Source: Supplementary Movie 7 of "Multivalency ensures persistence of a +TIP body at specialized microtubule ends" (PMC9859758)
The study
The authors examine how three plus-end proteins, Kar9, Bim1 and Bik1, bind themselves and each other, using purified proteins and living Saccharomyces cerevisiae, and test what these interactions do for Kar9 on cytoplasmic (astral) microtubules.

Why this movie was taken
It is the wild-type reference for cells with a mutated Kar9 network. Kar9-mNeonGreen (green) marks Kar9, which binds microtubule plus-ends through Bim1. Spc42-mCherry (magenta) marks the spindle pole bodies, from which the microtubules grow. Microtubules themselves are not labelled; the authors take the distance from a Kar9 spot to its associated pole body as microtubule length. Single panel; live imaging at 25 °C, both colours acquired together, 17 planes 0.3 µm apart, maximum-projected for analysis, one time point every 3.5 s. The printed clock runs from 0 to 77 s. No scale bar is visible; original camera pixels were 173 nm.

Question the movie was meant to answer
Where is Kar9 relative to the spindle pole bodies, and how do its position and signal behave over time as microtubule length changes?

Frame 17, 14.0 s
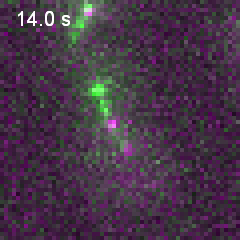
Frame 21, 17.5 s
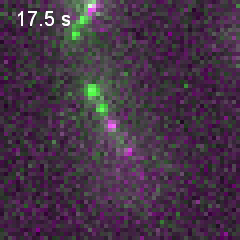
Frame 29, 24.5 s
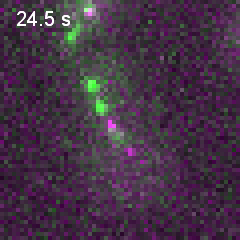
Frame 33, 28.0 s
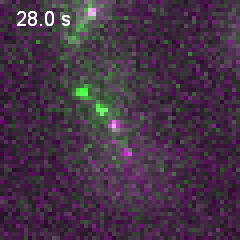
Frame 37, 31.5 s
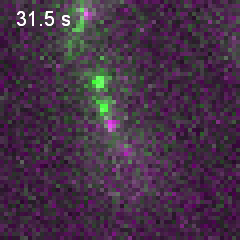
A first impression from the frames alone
A continuous Kar9 tail breaks into two separate bodies that later become one, with a similar inner-body position in two cells. Seen: at 14.0 s Kar9 forms a tail behind the tip cluster. By 17.5 s it has become two compact bodies with a gap. The inner one stays about 0.8-0.9 µm from the pole until 31.5 s while the tip moves outward, then fades by 38.5 s as the tip cluster broadens. In the neighbour, a continuous line at 35.0 s breaks into two spots at 38.5-42.0 s, the inner one again about 0.85-0.9 µm from its pole by eye. Inference: a lattice coat collapsing into droplets, then fusing or exchanging material, would look like this and would suit a cohesive, multivalent Kar9 network. Other readings are a shorter second microtubule capped by its own Kar9, or a fixed lattice patch. A stationary focus does not look like kinesin-carried cargo. The shared distance may be coincidence, since only two microtubules are visible.

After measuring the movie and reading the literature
Second Kar9 spot present before the supposed break-up
In one yeast cell two spots of the protein Kar9 really do sit one behind the other, but the inner spot was already visible near the pole before the supposed break-up, so it fits the extra, short-lived Kar9 spots the authors describe, although its cause cannot be tested without labelled microtubules.

What cannot be tested comes first. Microtubules are unlabelled and Kar9 tips are saturated, so this movie cannot say how many microtubules lie under the spots or whether one spot feeds another.

In the central cell two Kar9 bodies are real: 5 of 5 time points from 17.5 to 31.5 s have a gap deeper than any of 400 simulated graded lines. The inner one sits at 0.79-0.91 um while the tip advances to 2.0 um.

The break-up is not seen there. The profile is already split at 4 of 4 earlier time points, 3.5-14.0 s, with the inner spot starting 0.40 um from the pole. It moves out at 1.96 um/min, like the tip at 1.85, and then stalls. Nor is 'becoming one' shown: two weak inner spots remain at 38.5-42 s.

The neighbour is mixed. It is already split at 35.0 s, the frame described as a continuous line, and at 17.5 s, but unresolved at six other time points including 31.5 s. Its inner spot moves from 0.38 to 1.01 um, so there is no shared fixed position.

Movie 9 speaks against my reading: a line with no resolvable gap at 17.5-21.0 s becomes distinct foci at 24.5 s. Unresolved foci closer than about 0.5 um would look the same, but a coat that beads is not excluded there.

The simplest explanation for the central cell is the authors' own: an extra punctum on another microtubule tip, which later fuses or fades. I put it at only 45%, because the two spots swing together (r = 0.91, 9 steps; partly inflated by shared pole error) and the neighbour's spot makes a jump near 5 um/min. A cluster on the same microtubule is nearly as likely (32%); coat beading about 15%.

The paper shows this cell in Fig. 5c. By eye its panels include the beaded tail but skip the clear two-body phase; puncta fusion and splitting are counted in Fig. 7b. Extended Data Figs 7 and 8 do not plot inner spots. The nearest outside result that I opened is PMC9859754, where purified fission-yeast +TIP condensates coat, travel along and merge on microtubules, and leave droplet trails from gliding seeds.

Verdict: a real second punctum, of a kind the source paper already reports. The coat-to-droplet sequence is contradicted in the one cell where it was described most clearly, and untested elsewhere. What is left is a position-time course from one cell.

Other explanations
1. Kar9 cluster on the lattice of the same microtubule (patch or cargo), about 32%. For: co-swinging, offset from the pole-tip line at most about 0.1 um at 17.5-35 s, fast step in the neighbour. Against: stall of about 14-17 s and speed equal to the tip's in the central cell.
2. Coat breaking into droplets, about 15% (raised after). For: Movie 9 goes from no resolvable gap (17.5-21.0 s) to foci (24.5 s); neighbour unresolved at 31.5 s, resolved at 35.0 s; paper infers lattice wetting on Kar9 overexpression. Against: central cell split at 4 of 4 earlier time points; foci closer than about 0.5 um blur into a line, so an unresolved line is not evidence of a coat; no common position.
3. Fission of the tip cluster, about 6%. Against: in the central cell the inner spot starts pole-side. The paper counts splits, so it occurs in general.
4. Noise, z-sampling or compression, under 2% for the central cell at 17.5-31.5 s; more likely for weak spots after 38.5 s and the neighbour's marginal ones, which lie near the frame edge and clock.

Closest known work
Nearest: PMC9859758 (source, opened, keyword passages): same protein, same cell; secondary puncta, fusion, splitting, fading reported. Left over: only the position-time course of this one inner spot (one cell), a detail rather than a new finding.
PMC9859754 (opened, keyword passages): purified fission-yeast Mal3/Tea2/Tip1 with crowding agent; condensates coat the lattice, move to the plus end and merge with the tip droplet, and gliding seeds leave droplet trails likened to Plateau-Rayleigh instability. Closest to the coat reading and to the moving-packet reading; differs: in vitro, other species, motor-driven.
PMC3983083 (opened): Kar9-driven pivoting of astral microtubules; accounts for swinging.
PMC4657329 (opened): Kip2 needed for Kar9 accumulation at tips; relevant to the cargo rival.
PMC7895971 (opened) and PMC6754230 (opened, no Kar9 match): background only.
PMC10284871, PMC6959270 (not opened, a check/24 listings): TPX2 condensates on microtubules.

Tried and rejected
A neighbour test in a check was faulty: its simulated lines almost never returned a valley, because the minimum fell at the end of the profile, so its p values are discarded; a check replaces it with interior valleys and a graded null. Mass transfer: untestable. Fixed shared position: rejected. Spindle rotation as cause of swinging: spindle angle -24 to -28 deg between 28 and 31.5 s while the tip turns about 28 deg. Fits at 56-63 s unreliable. My earlier statement that both cells show the inner spot before any line is narrowed to the central cell, and for the neighbour to 35.0 s. Movie 9 at 3.5 s per time point is assumed.

